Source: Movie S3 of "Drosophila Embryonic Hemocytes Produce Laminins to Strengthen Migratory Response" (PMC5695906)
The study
The authors film hemocytes, the migratory macrophage-like cells of the Drosophila embryo, and test what laminins, which are extracellular matrix proteins, do in their migration. LanB1 encodes the only laminin beta subunit in the fly, so its loss removes laminin function.

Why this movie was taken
It covers one phase of hemocyte migration over the ventral side of the ventral nerve cord, at stage 13. Two living embryos are shown in ventral view: control (top) and homozygous for a deficiency removing LanB1, labelled LanB1def (bottom). Hemocytes express GFP-Moesin, an actin-binding marker that shows cell bodies and protrusions (white), under the hemocyte driver srpH-Gal4; no laminin is labelled. Thin coloured lines appear to be cell tracks, coloured by the time bar at lower right. Confocal images were taken every 60 s for about 70 min; the printed clock runs from 0:00:00 to 1:09:00. Scale bar 30 µm. The frames carry no anterior-posterior label.

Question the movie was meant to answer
How do hemocytes move and become arranged over the ventral side of the embryo during this period, and does this differ between control and LanB1 embryos?

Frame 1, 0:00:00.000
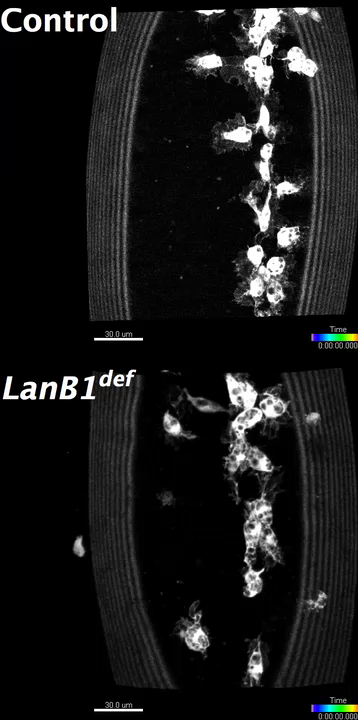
Hemocytes are macrophages born in the head mesoderm that spread through the embryo, one stream following the ventral midline between the nerve cord and the epidermis. They crawl on actin-rich lamellipodia and engulf apoptotic cells on the way. In other work, cells that have formed this midline file then move out sideways and space themselves into three rows, partly because colliding hemocytes repel each other. The matrix they crawl over includes laminin, which hemocytes themselves help to make, so the experiment asks whether the file and its lateral dispersal need it.

In the control, the file is already laid down as a nearly continuous chain, mostly one or two cells wide, with slender processes linking neighbours. About six cells sit off it, and some spread broad, ruffled lamellipodia away from the midline, so lateral exit has probably begun. Most of the flanking territory is still empty.

Hemocytes lacking LanB1 have also reached the midline, so laminin is not absolutely required to get there, but they form clumps separated by gaps. About six cells, several of them dim, already lie to the sides, as many as in the control and mostly farther out (roughly 30-55 µm from the midline, against 15-32 µm). The mutant therefore does not start with fewer lateral cells, though how they got there is not shown. Lamellae look smaller, and many bodies are packed with dark vacuoles, probably phagosomes holding corpses. Control cells have vacuoles too, partly hidden by saturated signal, so a difference in engulfment cannot be judged yet.

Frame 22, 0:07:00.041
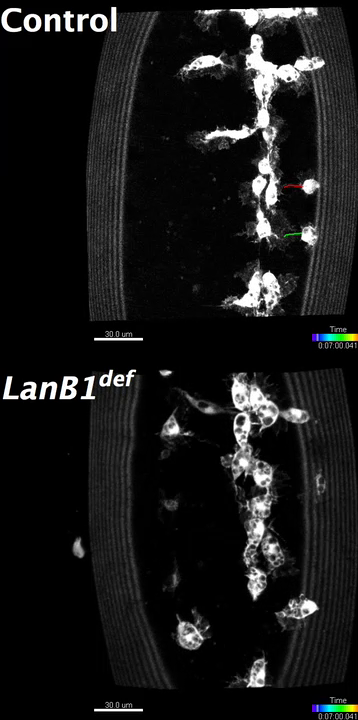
Control hemocytes are now leaving the midline file sideways. The two tracked cells, already just off the file at the start, crawl away from it almost perpendicular to the body axis, covering roughly 13-15 µm in 7 min (about 2 µm/min), while nearby midline cells hold position, so this is not embryo drift. On the opposite side, another hemocyte keeps its lamellipodium facing outward as its body stretches into a long strand whose rear still contacts the file. Front protrusion is probably outpacing release of the rear. The straight outward paths fit contact repulsion or outward guidance, which this interval cannot separate.

In the LanB1 embryo no cell clearly exits the midline. Its vacuolated cells shuffle, and the clumps join into a more continuous chain. Two cells at one lateral edge instead move inward, one touching the midline group. Laminin-deficient hemocytes can therefore crawl; the emerging difference is lateral dispersal, though 7 min is too short to call it blocked.

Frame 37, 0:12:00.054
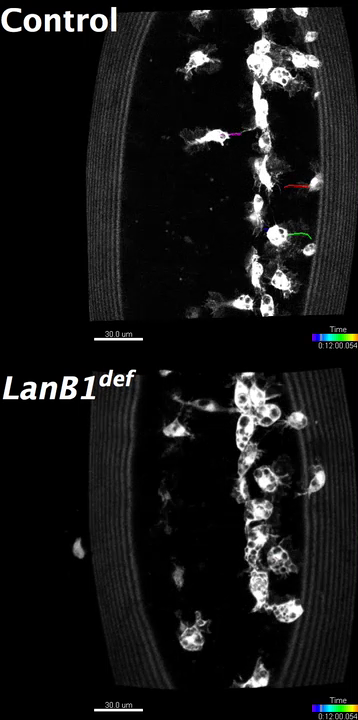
Control hemocytes keep leaving the file, and the cell still tethered to it at 7 min now brings its body outward by shortening its rear. Its trailing strand thins to a thread while the body gathers behind the lamellipodium and advances about 7 µm in the last 3 min. The thread still reaches the file at 12 min, and the drawn track covers part of it, so its break cannot be timed. Probably actomyosin contraction and loss of rear adhesion let the body catch up. Another midline cell rounds up and steps out behind a broad lamella, and the lower cluster loosens into separate cells, so gaps open in the file. The two early leavers stop heading straight outward: one slows, the other turns along the body axis. They may have reached a lateral position or met neighbours; their dimming at the curved edge limits the view.

LanB1 hemocytes still extend protrusions, but the chain largely persists. Two cells loosen from it by only a few micrometres, while the lower lateral cell continues inward and contacts the chain's end. Motility thus persists with little net dispersal.

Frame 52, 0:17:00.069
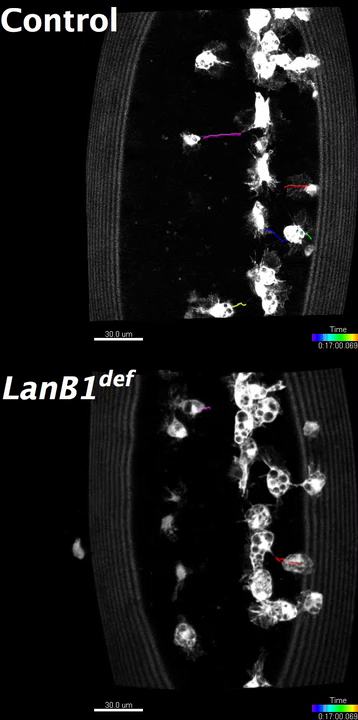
Control hemocytes continue to disperse, but individual cells move in bursts and can turn back. In the cell that had been tethered to the file, the front stays put for about 4 min; then the body surges roughly 9 µm and the lamella withdraws, leaving a compact cell, probably through contraction against a still-anchored front. Two more cells leave the midline on opposite sides, covering about 10 and 13 µm. An early leaver stops advancing and spreads its lamella back toward the midline, showing repolarization; whether contact or a lateral limit triggers it is unclear. One cell of the loosened lower cluster moves inward and rejoins its neighbours.

LanB1 hemocytes now disperse visibly too, weakening the earlier impression that they stay in the chain. One vacuolated cell moves about 11 µm outward, and another, long and stretched, releases its rear and rounds up laterally. The chain breaks, although an incoming lateral cell joins its lower end and a thin process links two others. Laminin loss therefore does not abolish lateral exit; delay or inefficiency remains possible.

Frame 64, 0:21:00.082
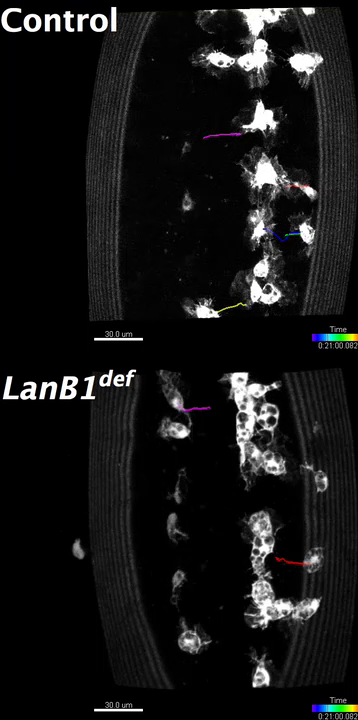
Control hemocytes are turning the midline file into spaced rows, with both outward and return movements. At one end, a dense group resolves into cells lying across the body axis, one central and one on each side; the cell on one flank gets there by moving about 7 µm back inward. Two other lateral cells advance about 8-10 µm outward. Remaining midline cells fan out lamellae on several sides, and one now meets the inward-facing lamella of an early leaver. A bright actin-rich bridge joins them, but they have not recoiled, so contact repulsion remains untested here.

LanB1 hemocytes also keep exiting: two tracked cells move about 10 µm outward on opposite sides, at speeds close to control. However, the thin process between two cells is lost, and the larger, vacuolated one moves back to the chain, widening the gap. Either repulsion or simple detachment could explain this. The difference now looks less like speed than like thinner spreading and persistent clumping at the midline.

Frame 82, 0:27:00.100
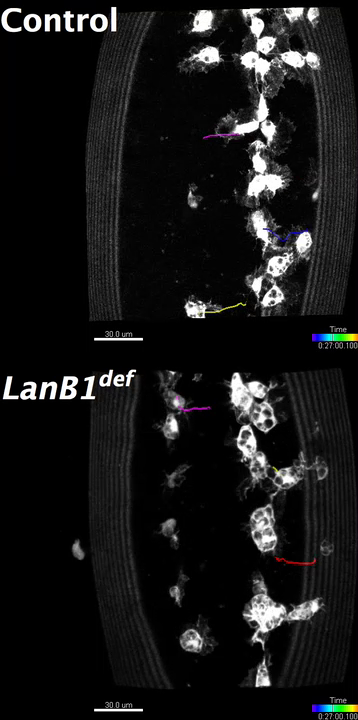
The early leaver bridged to the midline in the control now separates. By 24 min it has withdrawn its strand and compacted at the lateral edge, fitting contact repulsion. Its midline partner keeps a broad lamella toward it instead of recoiling, so the response looks one-sided and simple rear release remains possible. Other midline cells keep fanning out: the star-shaped mass resolves into separate cells, one pushing a lamella about 12 µm toward the empty flank, and a lower cell moves about 10 µm toward a lateral neighbour. Several cells there show large vacuoles, which weakens vacuolation as a mutant-specific feature.

In the LanB1 embryo the chain fragments into clumps. The middle clump pulls in its tail and loses contact with the lower one, whose cells pack into a tight, rounded cluster. One cell leaves the upper chain, moving about 12 µm outward to touch a lateral cell by thin processes. Laminin-deficient cells thus still exit, but neighbours seem to separate poorly, perhaps because adhesion to matrix competes weakly with cell-cell contact.

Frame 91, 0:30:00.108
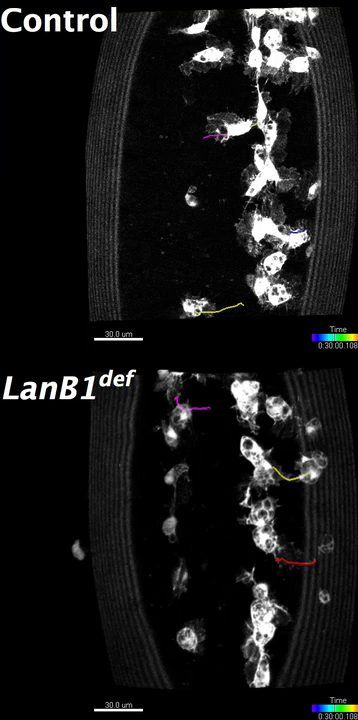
Laminin-deficient hemocytes now detach from neighbours readily, which weakens my earlier suggestion that they separate poorly. The cell bridging the upper chain and a lateral neighbour releases its rear, its body advancing about 15 µm in 3 min to gather beside that neighbour. A large vacuolated cell slides about 8 µm out of the top clump, opening a clear gap, and a stretched cell leaves the lower cluster, rounding up about 12 µm farther out. Such quick shortening probably reflects contraction with weak rear adhesion. The tight cluster unpacks into a column reaching the cell below, so clumping is partly reversible.

Control hemocytes move more by spreading. One midline cell drives its body about 6 µm outward behind a broad lamella, still tethered at the rear. Lower down, a midline mass sends a thick actin-rich arm to the vacuolated cell that stepped off the file at about 12 min and now lies at the lateral edge. No recoil is visible yet, so leaving the file does not end contact with it. The early leaver that withdrew by 24 min is a different cell, farther along the same edge, and has not been rejoined. The clearest contrast is still the control's larger lamellae.

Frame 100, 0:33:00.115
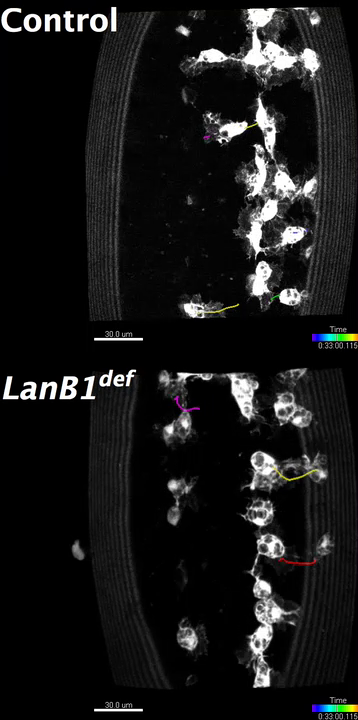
Control hemocytes keep turning the midline file into separate cells, while keeping contact through thin lamellae. The star-shaped mass splits by 32 min: one cell stays elongated along the axis, and the other compacts on the flank and fans a lamella toward its lateral neighbour, the early leaver that had withdrawn at 24 min. The two touch again by 33 min, so that separation did not last. Just below, the mass that sent the thick arm resolves into two overlapping midline cells. The arm is gone by 32 min, yet the lateral cell it reached does not spring outward but edges a few micrometres inward, arguing against strong recoil. A vacuolated cell lower down moves about 8 µm outward.

Laminin-deficient hemocytes also separate: two clumped cells round up and part. But several moves rebuild contact. One lateral cell crawls roughly 8 µm inward to a large vacuolated cell, another stretches back toward the midline clump it left, and two lateral cells joined by a strand draw closer as it shortens, probably by contraction. Their exits thus look less stable, though controls also turn back.

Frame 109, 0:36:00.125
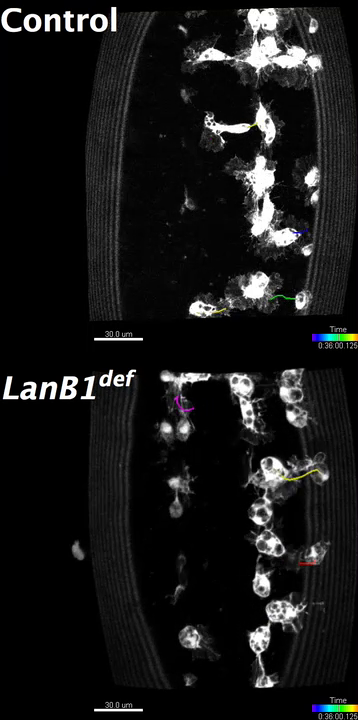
Control hemocytes show how reversible dispersal is. The flank cell that had just split from the star-shaped mass goes back about 12 µm, merging with its axial partner by 36 min and leaving a gap to its lateral neighbour. The vacuolated cell below it, which left the file at about 12 min and lost the thick arm by 32 min, also backs up roughly 5 µm into the midline group. The last note's idea that LanB1 exits are less stable therefore loses support. Outward drive continues elsewhere: the lowest midline cell fans lamellae on several sides, one almost reaching a lateral cell, while the cell on its other flank moves about 8 µm away. On the opposite flank, the cell that was driving outward with a tethered rear at 30 min stretches into a long rod between the lateral edge and a midline cell, probably anchored at both ends.

Laminin-deficient hemocytes resolve into a chain of rounded, vacuolated cells, mostly single and linked by short processes. One moves about 8 µm outward from the lower chain, and a lateral cell extends a faint lamella inward. They separate, but spread less than controls, perhaps reflecting weaker matrix adhesion.

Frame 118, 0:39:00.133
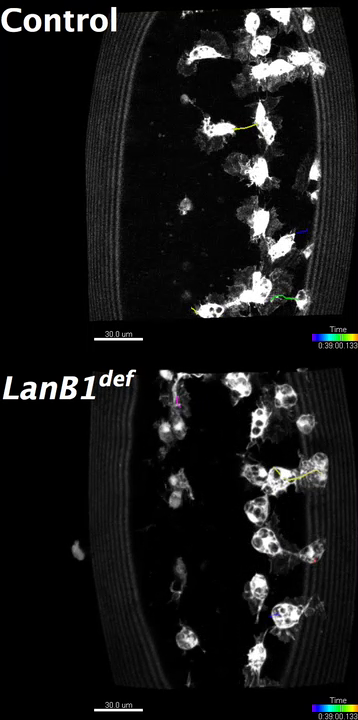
Control hemocytes break long tethers and become more discrete. The rod-shaped cell lets go of its midline neighbour while its outer end holds, and its rear shortens by roughly 8-10 µm, fitting the earlier guess of anchorage at both ends. Above it, another lateral cell's link to the dense group at that end of the file thins and is lost by 39 min, leaving a compact body with a broad lamella. Lower down, a thick actin-rich arm joins the lowest midline cell to a lateral neighbour, which moves about 6 µm back inward. That midline cell's lamella also reaches cells on its other flank, without visible recoil.

Laminin-deficient hemocytes loosen further too: the top chain parts by 39 min, two lateral cells separate, and the bottom cell slides about 10 µm along the axis. A midline cell nevertheless links to a lateral one by a thin strand where a faint lamella had reached inward. Spacing therefore emerges in both embryos, but mutant contacts rely more on narrow processes, perhaps because weaker matrix adhesion limits spreading.

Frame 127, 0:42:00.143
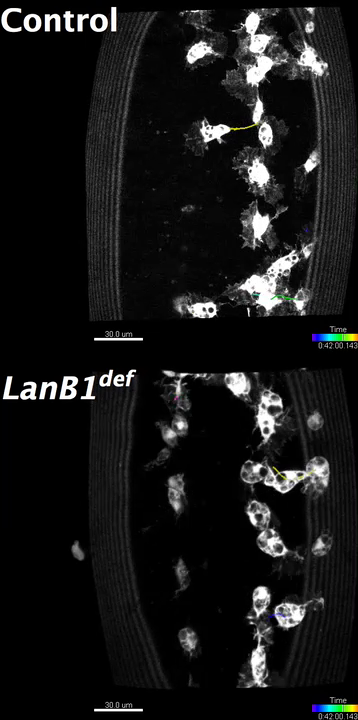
Control hemocytes part across a contact that had pulled them together. The thick arm between the lowest midline cell and its lateral neighbour thins by 40 min and is down to a fine thread at 42, while the neighbour shifts about 5 µm outward. This fits contact repulsion or simple rear retraction: the neighbour shows no clear new lamella facing away, since the faint signal on its outer side comes from a dimmer object already present at 39 min, probably a deeper hemocyte. The midline cell still spreads toward it, so any response is again one-sided. Higher up, the cell mass reaching the lateral edge splits into a midline and a lateral cell, and one axial mass resolves into two cells. Contact does not always separate cells: a vacuolated hemocyte stretches into a bridge and joins the lowest midline group.

Laminin-deficient hemocytes also trade contacts. The thin strand to one lateral cell breaks, and that cell rounds up. Meanwhile a vacuolated cell near the top moves roughly 10 µm inward and presses against the elongated cell, and a branched process reconnects the lower chain. Separation continues, but the lateral cells stay rounded with little lamella, perhaps because their grip on the matrix is weak.

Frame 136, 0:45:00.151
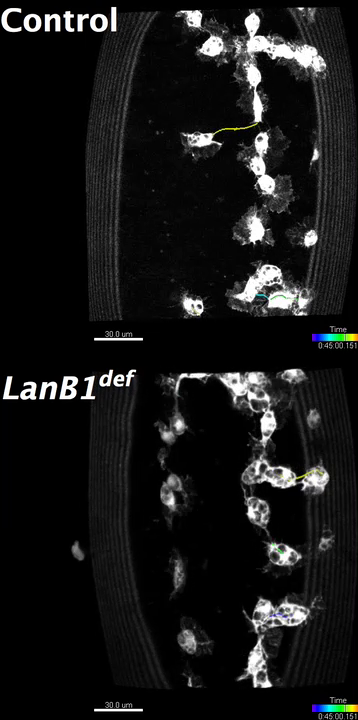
Control hemocytes now part in a two-sided way. The vacuolated cell bridging the lowest midline group and the lateral edge loses its outer contact by 44 min. Its body rounds up about 10 µm back into the group, while the lateral partner shifts roughly 8 µm the other way along the edge. Release of a bridge under tension probably drives both, and in other work such build-up and release of tension is itself a step in hemocyte contact repulsion (PMC4398973), so the two are not alternatives. Here, though, the lateral cell then fans its lamella inward, not away as lasting repolarization would predict. Another midline mass resolves into two cells, one spreading a broad lamella into the gap, and the tracked cell crawls about 10 µm farther outward. Near the top, however, a midline cell stretches to the lateral cell, undoing the separation noted at 42 min.

Laminin-deficient hemocytes still move: one vacuolated cell shifts about 11 µm outward, trailing a thin strand. Yet two cells lower down press together, and the row reaching the lateral edge stays joined. Their motility persists with narrow processes and little spreading, consistent with weak matrix adhesion.

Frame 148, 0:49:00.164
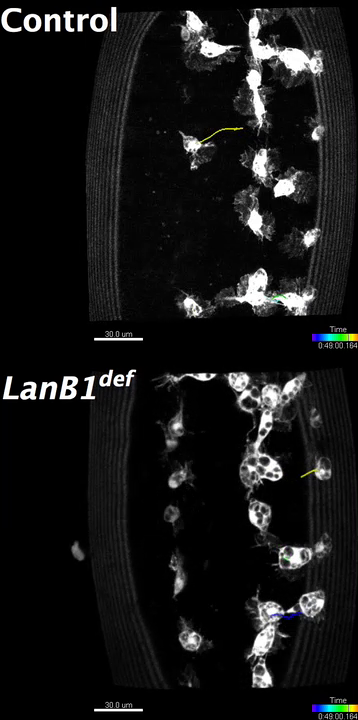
Laminin-deficient hemocytes complete several separations, so the persistent contacts in the last note were only delayed. The row reaching the lateral edge breaks by 47 min: the outer cell rounds up at the edge while its partner compacts back into the midline clump. Lower down, a pressed-together pair stretches apart, the outer cell moving about 13 µm outward and rounding up on a thin strand by 48 min. On the opposite flank, a lateral pair splits along the axis. A midline cell also moves about 7 µm outward to meet a lateral neighbour. A faint lamella appears between chain cells, so mutant spreading is reduced rather than absent.

Control hemocytes disperse behind broader lamellae. One midline cell advances roughly 12 µm into the gap, its lamella leading, while the cell below sends its lamella along the axis into the space left behind. The tracked cell creeps a further 5 µm or so outward, and a flank cell near the top stretches back toward the midline. Lateral exit thus operates in both embryos; spreading remains the clearer difference, probably reflecting adhesion to matrix.

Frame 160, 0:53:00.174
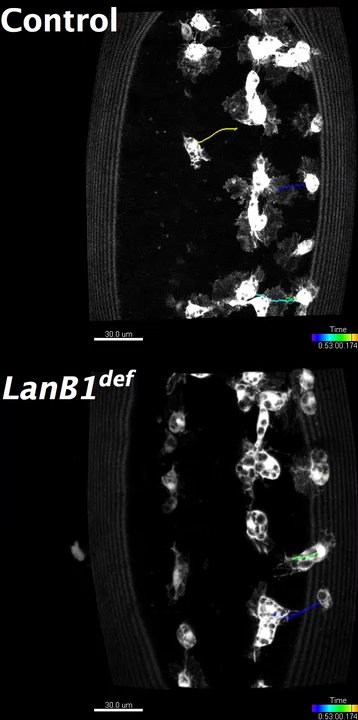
Control hemocytes are close to a three-row arrangement here. The midline cell that led with its lamella crosses another 15 µm or so to the lateral edge, at about 4 µm/min, then draws in its lamella and compacts. The flank cell near the top lets go of its stretch toward the midline and rounds up about 11 µm outward; lower down, a lateral cell becomes distinct from the lowest midline group. The midline cells left behind do the opposite: the lower one's axial lamella meets its neighbour by 50 min, a thick actin-rich bridge forms, and their bodies draw closer by 53. This contact pulls rather than repels so far, although in other work colliding hemocytes couple briefly before separating.

Laminin-deficient hemocytes also fill the lateral row. The cell on a thin strand breaks free by 53 min and shifts about 8 µm outward, while another stretches roughly 10 µm to press against an edge cell, still trailing thin processes. An edge cell fans a lamella inward, so mutant spreading is variable, and lateral exit itself clearly does not require laminin.

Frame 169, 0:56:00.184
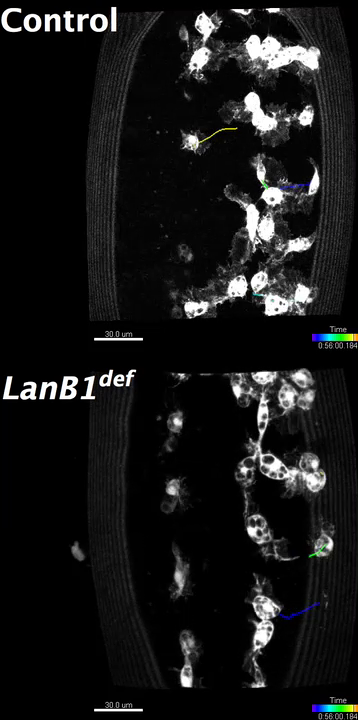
Control hemocytes in the midline mass couple briefly and then part, which fits contact repulsion better than the last note's "pulls rather than repels". The mass also proves to hold about four overlapping cells rather than two. By 55 min one has rounded up and moved several micrometres sideways, its bridge to the neighbour thinning; by 56 the other two lie side by side with a gap opening between them, and one spreads lamellae at opposite ends. Tension release or simple sliding could also separate them. Below, another midline cell body resolves into two. The lateral cells nevertheless spread lamellae back inward, so the emerging rows remain in contact.

Laminin-deficient hemocytes separate too. The cell pressed against the edge loses its tail by 54 min and rounds up laterally, while the lower midline clump becomes two cells along the axis. A vacuolated cell meets the edge cell's inward lamella by 55, and its neighbour below sends out a long, thin process. Another edge cell fades, probably leaving the imaged depth. Spreading still differs more clearly than separation.

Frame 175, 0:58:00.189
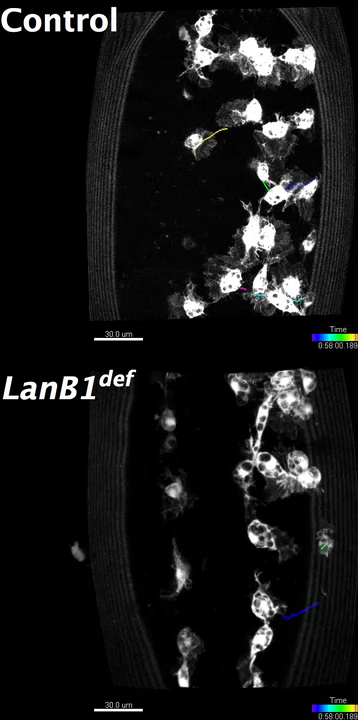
Control hemocytes now show a withdrawal that fits contact repulsion well, though again it is one-sided. A lateral cell that was spread inward toward the midline pair loses its broad lamella by 57 min, leaving a narrow, tapering process. By 58 it has retracted this and rounded up about 8 µm farther out. Lamellar collapse followed by retreat suggests contact-triggered repolarization, though contraction after lost adhesion could do the same. The pair does not retreat: its two cells close the gap and fan lamellae toward the vacated space, so the parting noted at 56 min was temporary. Higher up, two joined midline cells separate, while a midline cell and an edge cell stretch toward each other.

Laminin-deficient hemocytes give up some lateral ground: one of the two edge cells in the upper row crawls about 8 µm inward in 2 min and presses against the vacuolated midline cell, so mutant exits are reversible, like the control's. The other cells change position little. The midline cell with the long, thin process shortens it by 57 min and spreads a broader, faint lamella, and a fringed lamella grows from the row above. Lamella formation thus persists without LanB1; its extent or stability may be what suffers.

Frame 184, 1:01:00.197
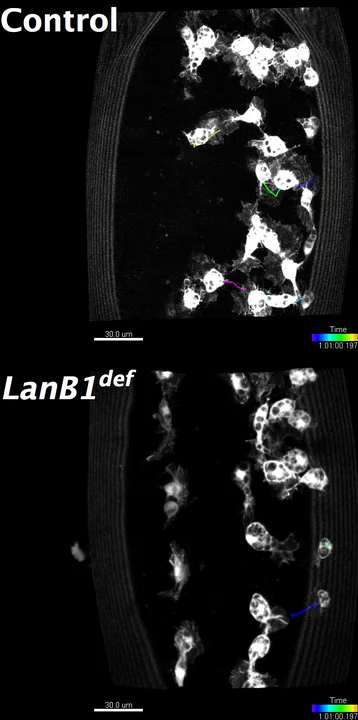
Control hemocytes are linking along the rows as well as across them. At the lateral edge, one cell sends a process along the axis that reaches the next edge cell by 59 min, and by 61 they form a slender chain. The midline pair, which had closed up, splays into a V, its bodies diverging while still joined at one end. One arm meets a hemocyte that has moved about 8 µm along the axis, trailing a tail. Contact thus reshapes these cells without clear recoil. Elsewhere, a tracked cell moves about 11 µm outward, and another reverses course.

Laminin-deficient hemocytes keep breaking links: the stretched chain cell loses its lower attachment by 61 min and shortens, probably by contraction. One edge cell draws in its lamella and rounds up. The rounded edge cell that faded by 56 min comes back into view at nearly the same place, which fits cells moving in and out of the imaged depth, so lateral cells may be undercounted. A midline cell spreads a ribbed lamella outward, again showing that protrusion continues without laminin.

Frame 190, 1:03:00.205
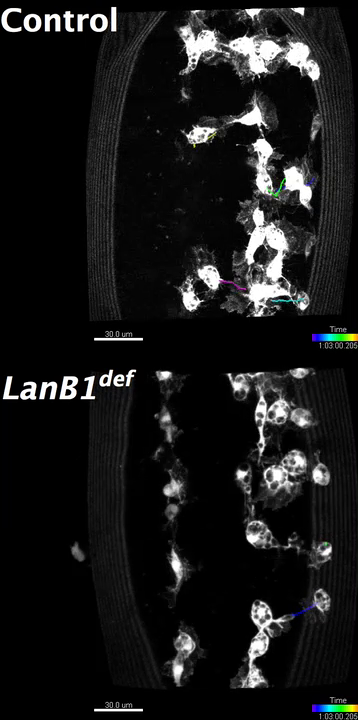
Control hemocytes separate at one set of contacts and join at another. The tracked pair parts: a gap opens by 62 min, then the outer cell shifts about 4-5 µm outward while its partner elongates along the axis and meets a midline cell that has moved about 7 µm inward. This fits contact repulsion followed by new contact, though pulling by neighbours could also contribute. The slender edge chain was brief: its link is gone by 62 min, and the upper cell compacts against the outer tracked cell. Below, the V-shaped pair stays joined and broad lamellae persist on its flank.

Laminin-deficient hemocytes lose some lamellae while building another. One outward lamella narrows to a thin, beaded process that reaches an edge cell by 63 min, and a second shrinks toward the rod along its middle. Over the same 2 min the vacuolated midline pair spreads a broad, ribbed lamella, so the cells can still make large ones; short lifetime, perhaps from weak matrix adhesion, remains a guess, and control lamellae also collapse at times. Beside the pair, an edge cell that had been touching it loses contact and rounds up at the edge. This is a lateral cell letting go again, not a new exit from the midline.

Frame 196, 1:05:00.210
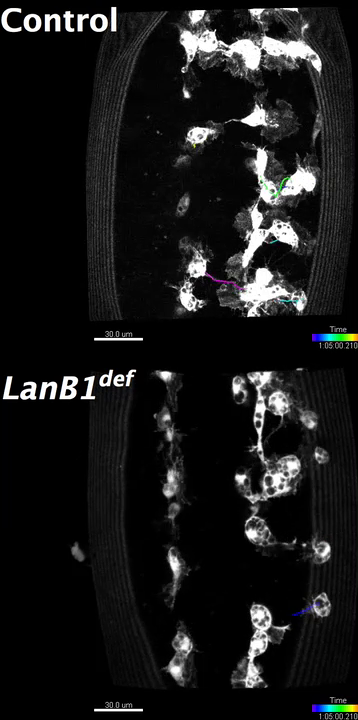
Control hemocytes again trade one contact for another, so separations here are often temporary. The outer arm of the V-shaped pair loses its link to the cell below by 64 min. The two then draw apart, the vacuolated arm cell about 5 µm outward and the lower cell back into the lowest midline group. This two-sided parting fits contact repulsion, though recoil of a stretched bridge would look similar. The tracked pair, which had separated by 63 min, is rejoined by a thick actin-rich bridge. Higher up, a lateral cell's link to the midline thins to a thread while its midline partner spreads a broad lamella the opposite way.

In laminin-deficient hemocytes, the ribbed lamella of the vacuolated midline pair collapses into strands by 64 min. The pair then packs against the neighbour they reach, and the stretched cell above reattaches. An edge cell moves roughly 12 µm along the axis, dimming. Fast movement thus persists while lamellae shrink quickly, probably because matrix adhesion holds them poorly.

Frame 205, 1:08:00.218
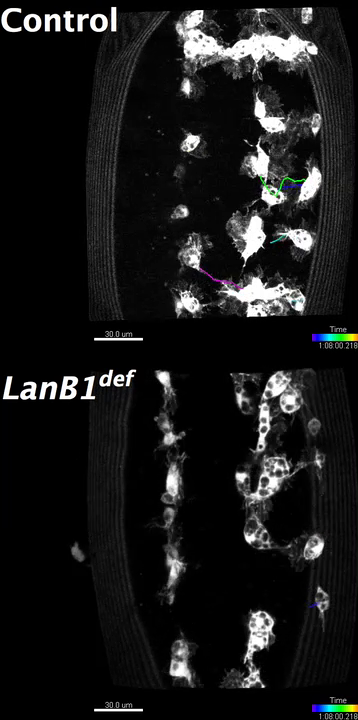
Control hemocytes now complete separations that were tentative before. The V-shaped pair finally parts: its outer, vacuolated arm cell moves about 9 µm outward as the link thins, and by 68 min the link is broken, leaving a tapered rear. Its axial partner compacts in place and fans a lamella toward the opposite flank. The tracked pair's bridge also proves brief: it stretches into a crescent by 67 min, then breaks, leaving one cell at the midline and one along the edge. Lamellae directed away from a lost contact fit contact repulsion, though outward pulling on tethers could contribute. The thread to the far lateral cell is gone by 66 min, and that cell rounds up.

Laminin-deficient hemocytes shift less and still trade contacts. The outward process of the lower midline pair is withdrawn and its cells compact, while the clump above links to an edge cell by a thin strand. An edge cell spreads a ragged lamella inward around the process reaching it, so protrusion continues without laminin, but broad spreading stays limited, probably through weak matrix adhesion.

